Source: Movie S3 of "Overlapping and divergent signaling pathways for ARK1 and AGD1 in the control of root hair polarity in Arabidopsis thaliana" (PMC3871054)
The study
Root hairs are tubular outgrowths of root epidermal cells that elongate at their tip. The authors use double mutants and live imaging to compare the roles of ARK1, an armadillo repeat-containing kinesin, and AGD1, an ARF-GAP, in root hair growth.

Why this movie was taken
It is part of a set filming the small GTPase RabA4b in wild-type and ark1 mutant root hairs. It shows one living ark1 root hair (allele given as ark1-4 in the methods) expressing EYFP-RabA4b, which labels trans-Golgi compartments/secretory vesicles. Single panel, greyscale; brighter means more EYFP signal. Spinning-disc confocal, 63x water-immersion objective; each frame is a projection of optical sections taken 1 µm apart. Total time is 1 h over 51 frames, so about 1.2 min per frame if evenly spaced (the methods state 30 s to 1 min). No clock or scale bar is visible in the frames supplied.

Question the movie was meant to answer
Where is the EYFP-RabA4b signal in an ark1 root hair over time, does its position or intensity change, and how does it relate to the growth of the hair?

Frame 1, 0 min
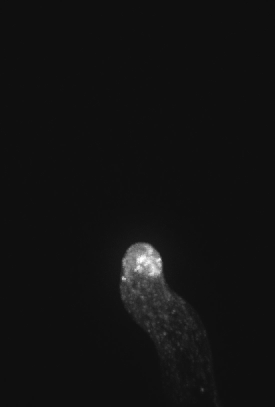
This root hair is a single epidermal cell that lengthens only at its dome, where secretory vesicles deliver membrane and wall material. EYFP-RabA4b marks the trans-Golgi and post-Golgi compartments that supply this secretion. In other work on growing hairs, RabA4b gathers at the tip, depends on actin to stay there, and disperses when growth stops. A tip-focused calcium gradient, phosphoinositides and ROP GTPases help define the growth site, while microtubules help keep its direction stable. ARK1 is a kinesin linked to microtubule dynamics, and hairs lacking it tend to grow wavy. The movie therefore asks whether the mutant fails to gather RabA4b at the tip, or gathers it but cannot keep it centred.

At the start, the cell is clearly polarized: RabA4b is concentrated in the dome and drops sharply to scattered puncta in the shank, probably individual trans-Golgi compartments or vesicle clusters. The shank has already bent one way and back, recording earlier changes in growth direction. Within the dome, the brightest clusters lie behind the extreme apex and toward the inner flank of the latest bend. If this asymmetry biases secretion, the hair might turn toward that flank, but one frame shows neither growth nor its direction.

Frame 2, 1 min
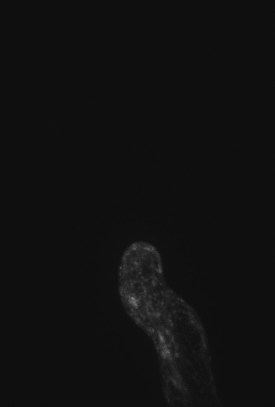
The hair has lost its apical RabA4b pool within about a minute, so the polarity seen at the start was not stably held. The bright clusters in the dome are gone and the dome's signal falls by roughly three quarters, leaving scattered puncta and thin patches just beneath the apical and flank membrane. In the shank, signal has regrouped into a cluster on the outer side of the latest bend and elongated streaks further back along the same flank. These streaks suggest compartments carried along actin cables by myosin-driven streaming, beside a dark region that is probably vacuole. The tip has not measurably advanced.

The visible shank as a whole gains no signal and the total in view falls by about half, so rearward spread into this stretch does not account for the loss. Compartments may have been carried deeper, out of view, or used up by fusion as the actin or calcium cues retaining them weakened; bleaching or a focus shift could add to the drop, though bleaching would not brighten parts of the shank. The dome also dims just after the first frame in the wild-type hair of this set (by about a quarter) and in a swelling *ark1* hair (by about half), so the start of imaging may contribute. Growth may have paused, but one interval cannot show that, or that losing ARK1 is the cause. The earlier flank asymmetry is too short-lived to predict a turn.

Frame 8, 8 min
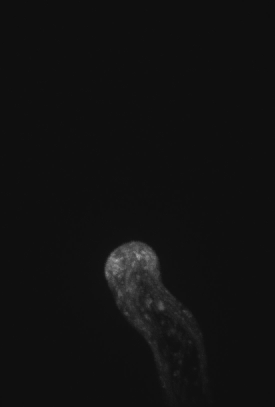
The hair has rebuilt its secretory pool and resumed expansion, but from a shoulder of the dome rather than straight ahead. RabA4b stayed sparse until about 4 min, then filled the dome by 5 min as the dark, probably vacuolar, space there gave way to dense cytoplasm. Signal rises in the shank at the same moment, so the supply probably arrived as a surge of cytoplasm from deeper in the hair. By 6 to 7 min RabA4b had concentrated against the outer flank of the latest bend. That flank bulges outward through 8 min while the apex barely advances, so the dome becomes wider and lopsided. The whole hair also shifts slightly that way, but the flank moves more than twice as far as the shank, so neither this shift nor a focus change alone can explain the bulge.

Renewed actin-based delivery and retention, perhaps with a shifted ROP or calcium domain, probably feeds wall expansion at this site. A broad pool still spans the dome at 8 min, so the focus is not tight. The mutant can therefore gather RabA4b; the earlier loss was temporary, and the new site lies opposite the first asymmetry. Losing ARK1 may loosen directional control, but one hair cannot show that.

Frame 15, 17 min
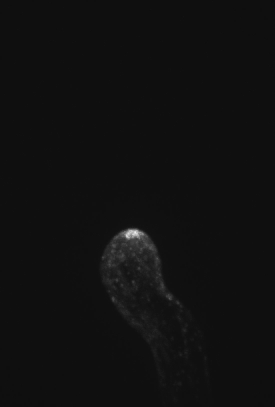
The hair has abandoned its flank site and set up a tight RabA4b focus at the apex, and forward tip growth resumes with it. At 10 min RabA4b is still gathered against the outer shoulder. By 11 to 12 min that pool has faded to scattered puncta and thin strands, and the flank's outward movement slows and stops. A small apical patch is present by 14 min, widens into a cap at 16 min and is a compact, bright cluster at 17 min. The apex, nearly still until 12 min, advances by about a quarter of the hair's width over these last five minutes.

The shoulder was therefore a transient site. RabA4b follows the expanding wall closely, though these frames cannot show which moves first. Probably the ROP, calcium or actin cues dispersed and reassembled at the apex, concentrating secretion there. The new axis turns away from the bulged flank, adding another bend. Losing ARK1 has not prevented a tight focus, but here its position was unstable.

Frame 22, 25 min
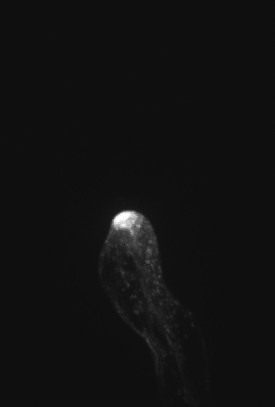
The hair now sustains tip growth, and its apical RabA4b pool grows and brightens even as its position drifts across the dome. The apex advances steadily, by about a third of the hair's width in 8 min, as a dome narrower than the old bulge, which stays behind as a swelling. The focus leans away from the bulged flank at 18 min, spreads as a thin apical cap at 19 min, then becomes deeper and much brighter by 22 to 23 min. By 24 to 25 min it is a dense mass on the bulged-flank side of the apex, where the new dome begins to protrude.

Delivery and retention are probably outpacing vesicle use, perhaps along actin cables: streaks run through the shank, and by 25 min a strand reaches the pool beside a dark, probably vacuolar, region. Unlike the earlier collapse, the focus now wanders without dispersing or stopping growth. This fits unstable positioning rather than failed recruitment, and if the bias lasts, the hair may turn that way.

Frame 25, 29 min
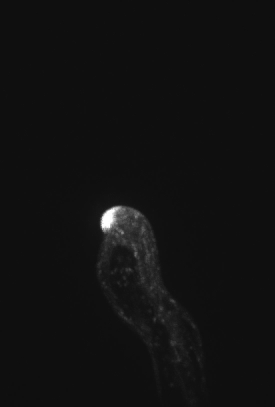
The hair is turning toward its old bulged flank: the RabA4b pool has moved off the apex, and the wall is expanding where that pool sits. At 26 min the pool is a main mass on that side plus a small separate cluster nearer the apex. By 28 min it is one larger mass on that shoulder, and by 29 min a compact, very bright patch pressed against the wall. The shoulder pushes outward about twice as far as the apex advances, leaving a notch between the new bulge and the older swelling.

The bias noted at 25 min therefore lasted as the hair turned. The growing wall already leaned to this side when the pool was only slightly off-centre, and the pool catches up over these minutes, so its shift does not clearly come first. A line of puncta leads along the opposite side toward the pool at 28 min, perhaps on actin cables, so delivery probably continues while the retaining ROP or calcium domain shifts sideways. The focus tightens as it moves, unlike the earlier collapse. In this *ark1* hair, focusing and centring look separable, though the mutation's role needs the wild-type comparison.

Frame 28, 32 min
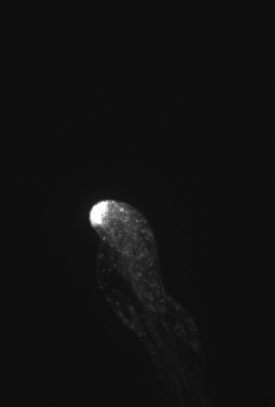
The turn is now becoming the hair's new growth axis: the RabA4b focus holds its place against the displaced shoulder, and the wall beneath it keeps moving outward in small, even steps. That shoulder advances by about a fifth of the hair's width in 3 min, mostly sideways, while the opposite side of the dome barely moves, so the tip narrows around the pool into an oblique point. The pool briefly trails toward the old apex at 30 min, then becomes deep and compact by 31 to 32 min. Its brightness is saturated, so further accumulation cannot be judged.

The cytoplasm behind the tip is also reorganizing. The dark, probably vacuolar, space of 29 min is largely replaced by granular RabA4b-bearing cytoplasm, which by 32 min runs obliquely back from the new tip, leaving the old swelling sparse. Actin-guided streaming has probably realigned with the new axis, sustaining delivery. Retention therefore looks steady here, unlike during the earlier collapse.

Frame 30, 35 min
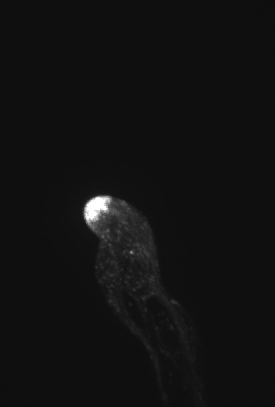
The hair keeps growing along its new oblique axis, but the RabA4b focus is starting to spread back toward the old apex. The pool deepens against the shoulder at 34 min, then by 35 min extends over the top of the dome with a ragged rear edge, thinning on the side nearest the old swelling. The tip advances by roughly an eighth of the hair's width, now forward as well as sideways, and rounds into a fuller dome. Retention is therefore intact while the retaining domain probably drifts again; whether this straightens the hair is not yet clear.

Behind the tip, RabA4b puncta refill the old swelling, and dark, probably vacuolar spaces now lie further back, divided by thin cytoplasmic strands. The oblique cytoplasmic path at 32 min was thus transient, weakening my suggestion that streaming had realigned with the new axis. The swelling's wall barely moves despite its puncta, so scattered compartments alone do not mark a growth site.

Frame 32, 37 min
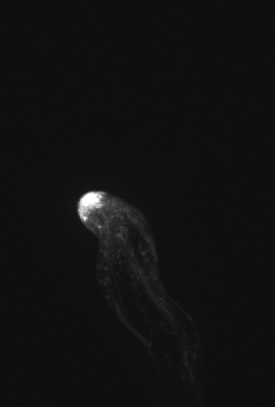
The hair keeps advancing obliquely while its RabA4b focus changes shape more than position. The pool is drawn into a compact patch against the outer shoulder at 36 min, then by 37 min extends over the top of the dome, with a dimmer, ragged tail and a few puncta left along the shoulder. Its centre shifts only slightly, so it remains on the outer side, and the tip gains roughly an eighth of the hair's width in much the same direction. The spread I noted at 35 min was thus a brief change of shape rather than a steady drift. The retaining ROP or calcium domain is probably nearly steady here while compartments are gathered and released around it.

Behind the tip, dark, probably vacuolar spaces push forward through the old swelling, replacing its punctate cytoplasm. The remaining cytoplasm is drawn into long strands, and by 37 min one runs from the shank to the dome's base, probably along actin cables. The vacuole thus seems to follow the advancing tip without displacing the pool.

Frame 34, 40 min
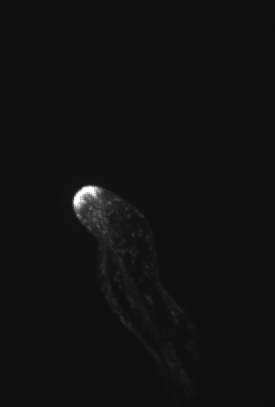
The hair's growth axis begins to swing forward again, back toward its original line, while its RabA4b pool is remodelled from a deep mass into a thin cap lining the oblique apex. At 38 min the pool still reaches well back into the dome, and a very bright cluster sits apart behind it, toward the old-apex side. By 40 min that cluster is gone and the pool's rear has cleared, leaving a crescent over the advancing tip. The tip gains about an eighth of the hair's width, now more forward than sideways, so growth does not require a deep pool, and its direction changes before the pool has clearly left the outer side.

Probably the rear of the pool was used in secretion or carried back by streaming, while compartments near the membrane were retained. The cluster may have rejoined the pool or broken up; its fate is not resolved. Unlike the early collapse, this loss of depth spares the apical focus. Behind it, punctate cytoplasm gathers toward the old-swelling side as dark, probably vacuolar space extends along the opposite flank.

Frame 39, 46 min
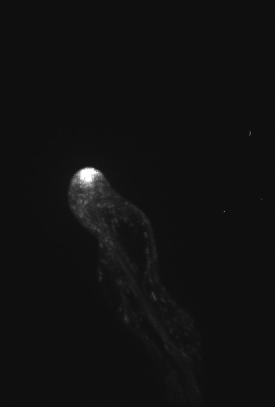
The hair completes another turn, this time back away from its bulged flank, and the RabA4b focus again comes to lie on the side that extends. The thin crescent thickens at 41 min and by 42 min condenses into a wedge on the old-apex side of the dome. The outer shoulder then slows and nearly stops by about 43 min, while the wall beneath the pool keeps advancing, by about a third of the hair's width over the interval, leaving a new concavity beside the old apex. The pool spreads into a cap at 43 min, shrinks at 44 min and is compact and centred on the new apex by 46 min. The wall had already begun to turn by 40 min, so the pool keeps pace with the new direction or slightly trails it. Probably a ROP or calcium domain, not imaged here, moved and set both.

A bright rod behind the pool at 44 min is gone by 46 min, probably a cluster in transit. Dark, probably vacuolar space fills the old apex, confining the main cytoplasmic path to the notch side, where long strands still connect shank and dome.

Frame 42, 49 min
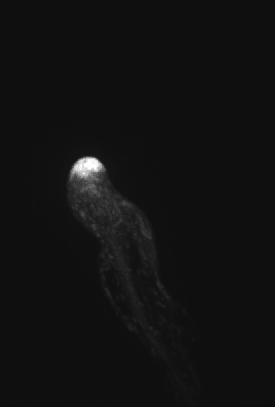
The hair is now growing straight along its new axis, and its RabA4b focus stays roughly centred on the apex while it enlarges. The tip gains about a fifth of the hair's width in even steps, while the flank walls behind it hardly move, so expansion is confined to the dome beneath the pool. The compact pool of 46 min broadens by 47 min, flattens into a cap with a sharp rear edge at 48 min, and by 49 min is deeper and fills the dome, with a thin tail toward the outer shoulder. Delivery and retention probably again exceed vesicle use, and for these minutes the retaining domain seems steady.

Bright clusters line up behind the pool at 47 min, leading from the notch-side cytoplasmic path, and are gone by 48 min. They may be compartments arriving along actin cables, but their direction is not resolved. Granular, stranded cytoplasm then replaces much of the dark, probably vacuolar, space in the old apex, so the confinement seen at 46 min was temporary. The pool persists through this rerouting.

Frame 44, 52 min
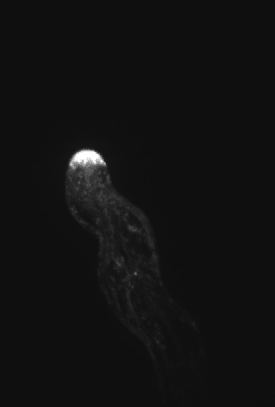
The hair continues straight growth along its new axis, and its RabA4b pool settles into a nearly symmetrical apical cap. The tip gains roughly an eighth of the hair's width in fairly even steps. The thin tail toward the outer shoulder is gone by 50 min, as the pool shortens to a cap with two small clusters behind it. By 52 min the clusters are no longer distinct, and the cap reaches about equally down both sides of the dome, with a ragged rear edge. The retaining ROP or calcium domain is therefore probably centred, and this hair can hold a focused, centred pool for several minutes without ARK1. Saturation hides any further accumulation.

Behind the cap, RabA4b-bearing cytoplasm thins at 50 min and is granular again by 52 min, while dark, probably vacuolar, space reopens in the old apex, crossed by strands and a small cluster. Streaming and vacuole shape thus keep changing without disturbing the focus, which suggests that local retention at the tip matters more than any one delivery route.

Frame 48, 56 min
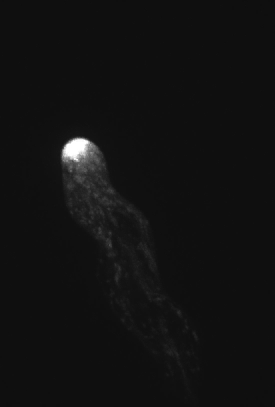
The hair is starting to turn back toward its outer shoulder as the RabA4b focus leaves the centre and the dome expands on that side. The cap extends down the outer flank at 54 min. By 55 min it is looser and less intense, trailing granular signal back across the opposite side, and by 56 min it is again compact and saturated against the outer side of the apex. The tip advances by about a quarter of the hair's width in even steps, veering outward most in the last minute, while the opposite wall barely moves. The centred state at 52 min was therefore temporary. The wall and the pool shift together within the time between frames, so which leads is not resolved; probably the ROP or calcium domain moved, and the trailing compartments dispersed or joined the new focus.

A beaded file of RabA4b compartments runs from the notch-side path toward the pool at 53 min and is gone by 54 min. Its alignment suggests transport along an actin cable, though its direction is unresolved. Dark, probably vacuolar, space enlarges in the old apex, then partly refills with granular cytoplasm, while growth continues.

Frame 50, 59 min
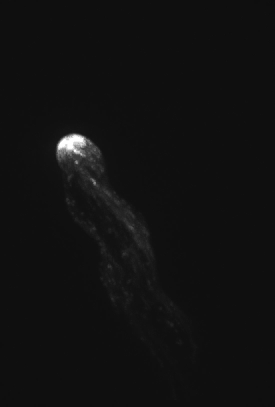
The hair carries its outward turn forward while its RabA4b focus loosens without collapsing. The tip advances by about an eighth of the hair's width, obliquely toward the outer shoulder, and the opposite wall barely moves. The pool stays compact on that side at 58 min, with a short file of puncta behind it. By 59 min it is a thinner, lobed cap spreading over the apex, with a bright rod and separate clusters at its rear. Retention has probably weakened at the back of the pool, or secretion and streaming are removing compartments faster than they arrive.

Behind the dome, the cytoplasmic path has switched sides. Long strands form through the old apex at 58 min and merge into a broad band reaching the dome by 59 min, probably along actin cables, while dark, probably vacuolar, space replaces the notch-side route. Growth survives the switch, again favouring local retention over any fixed route. Over the hour, this *ark1* hair repeatedly focuses RabA4b but does not keep it centred; only wild-type hairs can show whether that reflects losing ARK1.

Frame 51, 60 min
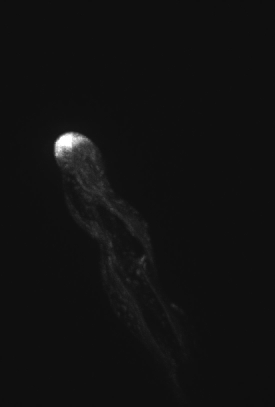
The hair ends the hour still turning outward, and its RabA4b pool has tightened again on the side where the dome is advancing. The lobed cap of 59 min becomes a compact, saturated mass against the outer shoulder, leaving only a thin, dimmer layer across the apex; its straight inner edge is probably compression. The tip gains roughly a twentieth of the hair's width toward that side. The loosening at 59 min was therefore brief, and the rod and rear clusters probably joined the pool or were carried away by streaming.

Finely granular RabA4b-bearing cytoplasm now fills the dome behind the pool. The broad band of 59 min has opened around a dark, probably vacuolar, space, leaving strands along both flanks, probably on actin cables, so delivery no longer favours one side. The focus thus tightens off-centre despite this rerouting: at the end, this *ark1* hair still recruits RabA4b strongly but has not recentred it.

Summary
This root hair grows where secretory vesicles feed wall expansion in its dome. In other work, actin, calcium and ROP GTPases retain RabA4b compartments there, while microtubules steady direction; RabA4b loses its tip position after actin disruption but not after microtubule disruption (PMC4180857). Here RabA4b was apical at 0 min, mostly lost from the dome by 1 min with no measurable advance, and refilled the dome by 5 min. It then gathered on one flank, which bulged from 6 to about 11 min. That site faded, and a compact focus formed at the apex by 17 min as forward growth resumed. From then on the hair advanced almost continuously while the focus wandered: it turned toward the bulged flank at 25–29 min, swung back from about 38 to 46 min, grew nearly straight with a roughly centred pool at 46–52 min, and veered outward again from 54 to 60 min. Overall the tip moved about two and a half hair widths, leaving a wavy shank. Meanwhile vacuolar spaces and cytoplasmic strands, probably organized by actin, repeatedly rearranged. The cues that moved the focus were not imaged.

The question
EYFP-RabA4b is concentrated in the dome for most of the hour, with puncta and strands in the shank. Its position and amount both change: it is lost at 1 min, sparse until 4 min, on the flank at 6–10 min, apical at 17 min, brighter by 22–25 min, off-centre at 29 min, centred at 49–52 min and off-centre again at 56–60 min. Growth stalls when the focus is lost, and the focus otherwise lies on or near the side that expands. In the wild-type hair of the same set, the pool never disappears while the tip is in view: it swings by up to about a fifth of the hair's width but returns within minutes, and the hair grows straight at about 0.1 hair widths per minute, against about 0.06 here after 17 min. The movie answers clearly for location and growth, but only partly for intensity, because the later pool is saturated and part of the first drop may come from the start of imaging: the dome also dims then in the wild-type hair, though much less. One hair of each genotype cannot show that losing ARK1 causes the wandering.

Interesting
First, the RabA4b focus does not clearly steer the hair. Growth direction and focus direction turn together, and the wall tends to turn level with the focus or about a minute before it, at 12–13, 22–24 and 38–42 min. Vesicles may follow a polarity cue or a yielding wall rather than set the direction. Moderately sure that the focus does not lead by minutes; less sure that it trails, since the lag is close to the time between frames and the pool is saturated. Test with unsaturated imaging every few seconds in many wild-type and *ark1* hairs.

Second, the focus survives rerouting of cytoplasm and vacuole (46–60 min), and growth survives a thinner pool (40 min). Retention at the membrane may matter more than delivery route or pool size. Moderately sure, since projections blur depth; test by photobleaching the pool while imaging actin and tonoplast markers, with mild actin inhibition.

Third, after the early collapse, growth restarted on a flank and then moved to the apex. The polarity domain may have re-formed at a new place, perhaps without microtubule guidance. Low confidence: it happened once, and mounting or imaging stress could explain it. Test by imaging ROP and calcium reporters with RabA4b in both genotypes after a controlled pause.

